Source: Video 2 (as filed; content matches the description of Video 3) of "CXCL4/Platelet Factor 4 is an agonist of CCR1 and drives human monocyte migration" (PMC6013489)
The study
The authors ask whether the platelet chemokine CXCL4 makes human monocytic cells migrate, and through which receptor, using chemotaxis chambers, calcium and receptor assays, and live imaging.

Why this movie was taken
Going by the label, it is the no-chemokine control for movies with a CCL2 or CXCL4 gradient. Cells of the human monocytic line THP-1 are loaded and aligned at one end of a 5 µm deep, 260 µm long microchannel (terrace) in a TAXIScan device at 37 °C. Unstained cells, greyscale, single panel. One image per minute; the printed clock runs from 0 to 1 h 59 min. Scale bar 100 µm.

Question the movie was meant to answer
How do the cells behave in the channel over two hours when no chemokine is added, and do any move along it?

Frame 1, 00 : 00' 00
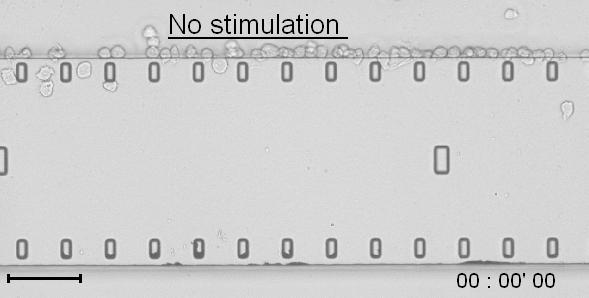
Human monocytic cells, most likely THP-1, sit at the mouth of a slit only 5 µm high, much thinner than the cells themselves. To enter, a cell must flatten, deform its nucleus and crawl. In monocytes generally, chemokine binding to a G-protein-coupled receptor biases actin assembly toward the side facing the source, while myosin II contraction pulls up the rear; CCL2, for example, acts through CCR2. Here no chemokine is added, so the cells have no imposed direction, and whatever they do reports their basal motility, plus any passive drift. That is the baseline against which CCL2 or CXCL4 responses must be judged.

At time zero most cells are lined up along the entrance edge as rounded bodies, unpolarized and still outside, as expected of cells that normally grow in suspension. A few straddle the edge. Beside one of these, just inside, lies a thin, pale, stretched outline without a clear cell body, which may be a flattened cell or only residue. About half a dozen cells already lie just inside, and one is roughly 70 µm in; these look broader and paler, consistent with being pressed flat between the two surfaces. Some have ruffled or angular outlines, suggesting active cortical actin even without stimulus. They were probably pushed in during loading, though earlier crawling is possible. The rest of the channel is empty of cells, so later arrivals will be easy to recognize.

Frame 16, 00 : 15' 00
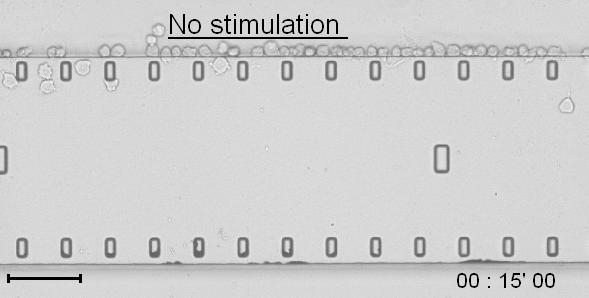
The monocytic cells are mechanically active but hardly travel: without chemokine they extend their edges in changing directions and pull them back. The cell just inside the entrance near the middle of the row shows this best. Its rim switches between smooth and ragged every few minutes, carrying knobs and short spikes at 12–13 min, smooth at 14 and ragged again at 15, yet it stays in place. The deepest cell changes from tailed to angular and shifts only about 3 µm. This probably reflects spontaneous, short-lived actin assembly that never settles into a stable front and contractile rear; these images cannot separate small ruffles from blebs. The first exception is the cell at the left end, which rounds the corner of a pillar from about 8 min and settles roughly 10 µm deeper.

Cells in the row also test the slit without entering. Toward the right end, lobes reach about 10 µm inside over the first minutes and shrink by 12 min; farther along, another cell bulges about 15 µm in at 12 min and has largely withdrawn by 14. A front can therefore form under the roof, but it does not bring the whole cell in. A loose cell outside leaves the view within minutes, probably carried by fluid, while the deepest and mid-row cells inside do not shift with it, which argues against strong flow along the channel.

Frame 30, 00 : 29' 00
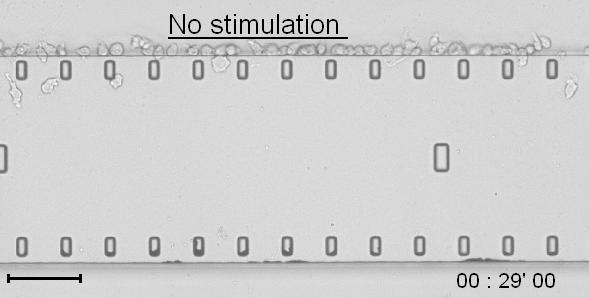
The monocytic cells now crawl clearly without chemokine, but not in a common direction. The cell nearest the left end of the entrance row changes from broad and ragged to a spindle about 50 µm long, and its body moves a further 15–20 µm deeper. Meanwhile the deepest cell, at the opposite end, elongates and moves about 20 µm back toward the entrance, nearly all of it after 24 min. Two flattened cells just inside slip back across the edge between about 20 and 29 min. Simultaneous opposite movements argue against uniform flow; probably each cell breaks symmetry spontaneously, with actin pushing one side and myosin II retracting the other. For the two that left, release from confinement may also help.

Some cells still just reshape in place, while many in the row outside become irregular. Toward the right end, one of these pushes a narrow process into the channel from 27 min, reaching 15–18 µm past the edge by 28–29. Better adhesion or recovery after loading could explain why crawling strengthens now.

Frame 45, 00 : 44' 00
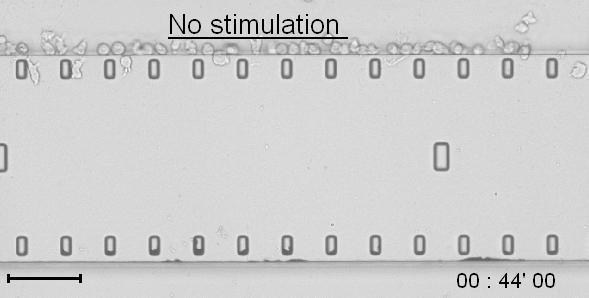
The monocytic cells in the channel now polarize and crawl well, but most head back out rather than onward. The left-end cell branches at its deep tip by 32 min, turns sideways by 34, drags a long tail at 36 and 39, then swings toward the entrance, ending about 25 µm closer to it. Its neighbour first edges slightly deeper, then passes around a pillar on the way back. The third cell withdraws trailing thin, fibre-like strands, and the formerly deepest cell also returns about 25 µm, mostly by 33 min. The mid-row cell stays put until about 42 min, then starts to slip across the edge.

One cell does the reverse for a while. The row cell toward the right end that had pushed a process inside widens it into a tongue about 20 µm past the edge by 32–34 min, but its dark, rounded body stays at the edge; the tongue then shortens to about 10 µm by 40 min. An inward front thus forms without chemokine and is not maintained; failure to draw the nucleus in is one possible reason.

This opposite excursion, staggered turns and trailing tails argue for crawling over bulk drift: probably an actin-driven front that keeps re-forming elsewhere while myosin frees the rear. Easier space at the edge or cues from the packed row might bias the outward trend; with so few cells, chance also remains possible. No cell crosses any large part of the channel.

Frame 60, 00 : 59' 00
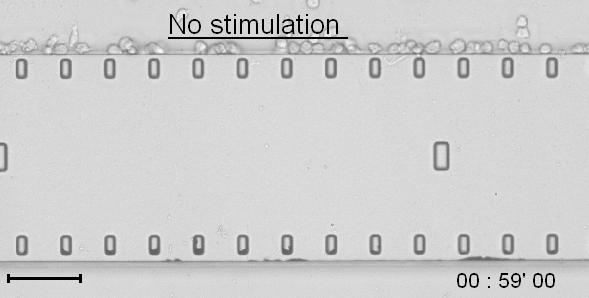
The monocytic cells have now emptied the channel: without chemokine, every cell that was clearly crawling inside goes back out or leaves view at the side, and none replaces it. They go one by one. The left-end cell squeezes across the edge between about 48 and 51 min, shortly after its neighbour. The body of the mid-row cell is out by 48 but leaves a small tail inside until about 57, as if the rear were slow to release. The third, still ragged, crosses by about 53. The right-end cell wanders sideways to the limit of view, reaching the entrance edge around 54. The row cell that had pushed a tongue inside withdraws its last stub by about 53, so its partial entry also fails.

Staggered exits fit individual crawling, probably helped by easier space outside, where a cell need not stay flattened. Outside, the row loosens, gaps open, and some cells elongate and move away from the edge, while a nearby pair barely shifts. Unstimulated cells are thus motile but not drawn inward. The stretched outline just inside the edge has kept its shape throughout; it is probably residue or a dead, stuck cell and is not counted as a cell in the channel.

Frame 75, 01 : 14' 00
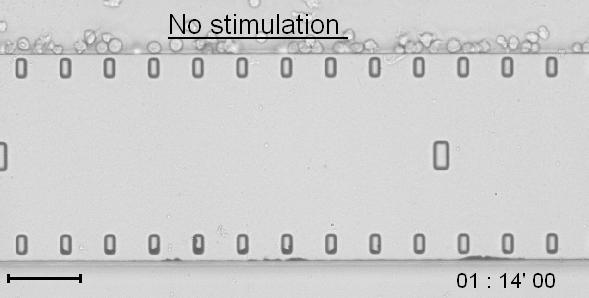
The monocytic cells stay active but remain outside: over these 15 minutes none enters the channel, which stays empty apart from the unchanged stretched outline at its edge. They have an open path and can clearly change shape, so failure to enter is not simple paralysis. Without chemokine, probably nothing sustains an actin front toward the slit long enough to flatten the cell and push its nucleus in.

Along the row, cells keep regrouping and reshaping. The pair standing off the edge toward the right end joins its neighbours in a loose cluster by about 62 min. Outside the left part of the row, a cell stretches into a thin body 30–35 µm long at 69 min, thickens over the next two minutes and appears to rejoin the row by 72, so polarized crawling outside is as short-lived as it was inside. Between 72 and 74 min a ragged cell left of centre becomes smooth and round in place, and several others now look round too. Probably they have retracted protrusions and loosened adhesion as cortical tension dominates; a small focus change may exaggerate this.

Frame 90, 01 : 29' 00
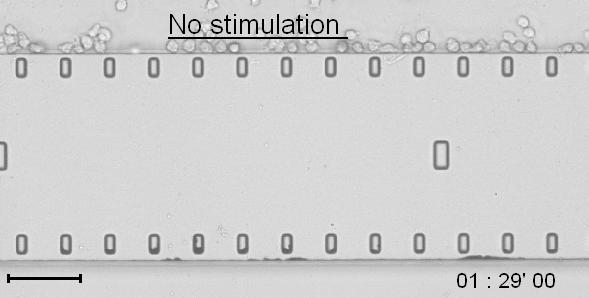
The monocytic cells keep moving outside, but none enters the channel, which stays empty for a second 15-minute interval beyond the unchanged stretched outline at its edge. Their movement mainly rearranges the row. The lone round cell left of centre joins its neighbours toward the middle by about 84 min, while the group on its other side shifts slightly the opposite way, leaving a bare stretch of entrance roughly 75 µm wide. Opposite shifts fit individual crawling or local jostling better than bulk flow. Near the right end, cells stack outward from the edge instead of pressing in.

The cells probably cling to one another as they meet: leukocytes can bind their own kind through β2 integrins such as LFA-1 and their ICAM partners (PMC10886500), though adhesion is not measured here. Round and irregular cells coexist throughout, so the rounding at 72–74 min was not a lasting, population-wide shutdown. The cells still have shape-changing machinery, but without chemokine nothing visibly directs it into the slit.

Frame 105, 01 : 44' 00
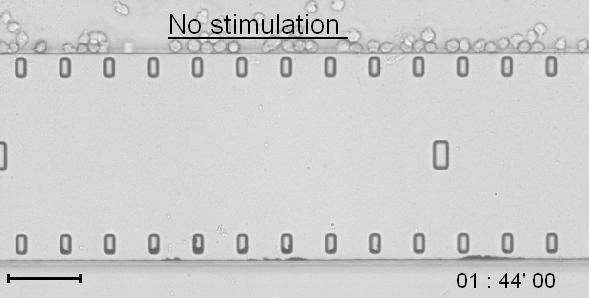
The monocytic cells still reshape and shuffle along the entrance, but none enters the channel, now empty of whole cells for a third 15-minute interval apart from the unchanged stretched outline at its edge. One cell just right of the bare stretch pushes a small protrusion about 5 µm across the edge at 91–92 min and has withdrawn it by 93. In the left part of the row, one cell draws away from its neighbours by 34 min past the hour and stays between two groups, changing from oval to ragged to small and angular while gaining little ground. The group beside it reshuffles into a tighter clump. Toward the right end, cells spread sideways and fill a gap of roughly 25 µm, while the bare stretch left of centre stays open.

Separation and clumping occurring side by side suggest weak, reversible contacts, so the clinging proposed earlier is probably not what holds cells outside. More likely, actin protrusions keep forming and collapsing without a cue to stabilize one facing the slit, as the brief probe illustrates. Loss of vigour over time seems a weaker explanation, because ragged, shape-changing cells persist, although many toward the right now look rounder.

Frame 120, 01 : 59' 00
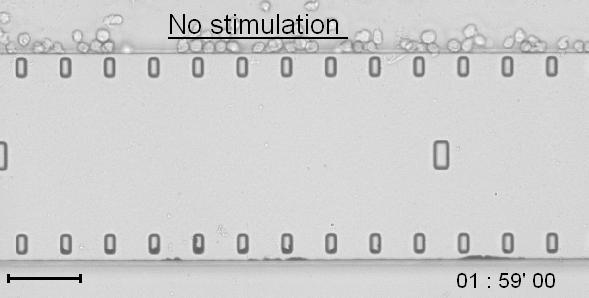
The monocytic cells end the two hours as they spent the second: active outside, with none moving along the channel. Two of them briefly test the slit. A cell in the clump left of the bare stretch pushes a lobe about 7 µm across the edge at 50 min past the hour and has pulled it back within about two minutes. Toward the right end, another pushes a narrow protrusion inside at 54, reaching about 10 µm at 56; it shrinks after 57, though a small pale lobe still crosses the edge at 59. These probes show that the slit can be reached, and fit actin fronts or blebs that form spontaneously but shrink before the nucleus and cell body follow.

The tight clump left of the bare stretch loosens into separate cells, while on the right the row breaks into small, outward-stacked groups, further support for weak, reversible contacts. Ragged cells persist beside round ones, so exhaustion remains an unlikely explanation.

Over the whole movie, unstimulated cells crawl and even leave confinement, but show no sustained inward migration. This is a low baseline; whether CCL2 or CXCL4 changes it must come from the paired movies.

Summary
To enter a slit 5 µm high, monocytic cells, most likely THP-1, must flatten, deform the nucleus and keep one actin front ahead of a contracting rear. Chemokine receptors normally bias that front; here no chemokine was added. At time zero, rounded cells lined the entrance and about half a dozen already lay inside, probably pushed in during loading. Until 15 min those inside mostly reshaped in place, though the left-end cell settled about 10 µm deeper. By 29 min some had polarized and crawled in opposite directions, one 15–20 µm deeper and another about 20 µm back, while two slipped out. From 29 to 57 min the remaining cells turned, trailed tails and left one by one, the right-end cell wandering to the limit of view. Meanwhile one row cell pushed a tongue about 20 µm inside by 32–34 min and withdrew it by about 53. The channel then stayed empty of whole cells, apart from an unchanged stretched outline at its edge, probably residue. Through the second hour, cells outside kept reshaping, clumping and separating, with brief probes of 5–10 µm across the edge near 1 h 31, 1 h 50 and 1 h 56 min; a remnant of the last was still there at the end. Actin and myosin roles are inferred from shape.

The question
Without added chemokine, the cells were motile but did not migrate along the channel. Those starting inside made short, changing excursions, the clearest inward one about 25 µm over the first 29 min, then left; none crossed the 260 µm terrace, and no cell from the row became established inside, the best attempt being the 20 µm tongue. The 0, 29 and 59 min frames show the excursions and emptying; the 1 h 29 and 1 h 59 min frames show the channel still empty. The movie answers its descriptive question clearly for this field. In the paper's movie labelled CXCL4 whose cells look like these, about ten cells lie roughly 80–220 µm inside by 29 min, so similar cells can enter and advance in such a channel; many there had already begun entering at time zero, so the starts are not matched. The paper's other unstimulated movie shows clearly smaller, sparser cells, which favours THP-1 here. As a control it remains partial: it is one run, few cells began inside, and the file labels are mixed up.

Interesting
First, the cells inside left rather than dispersing. They may prefer less confined space, or follow cues from the row; chance is possible with so few. I am confident of the exits, unsure of the cause. Varying slit height, placing cells mid-channel and removing the row would separate these, with beads to check flow.

Second, crawling strengthened late and cell by cell: the left-end cell moved from about 8 min, the deepest only after 24, the mid-row cell after 42. Adhesion, recovery from loading or slow adaptation to confinement could cause this. Confidence in the staggering is good, in a shared delay low. Testing would combine different rest times and surface coatings with live actin and myosin reporters; blocking myosin II would test rear retraction.

Third, row cells repeatedly pushed protrusions into the slit but never followed with the body. The tongue is clear and the later probes are small; the cause is a guess. The nucleus may be the obstacle, or the front may lack a cue to last. A nuclear label, taller slits and uniform chemokine would separate these.

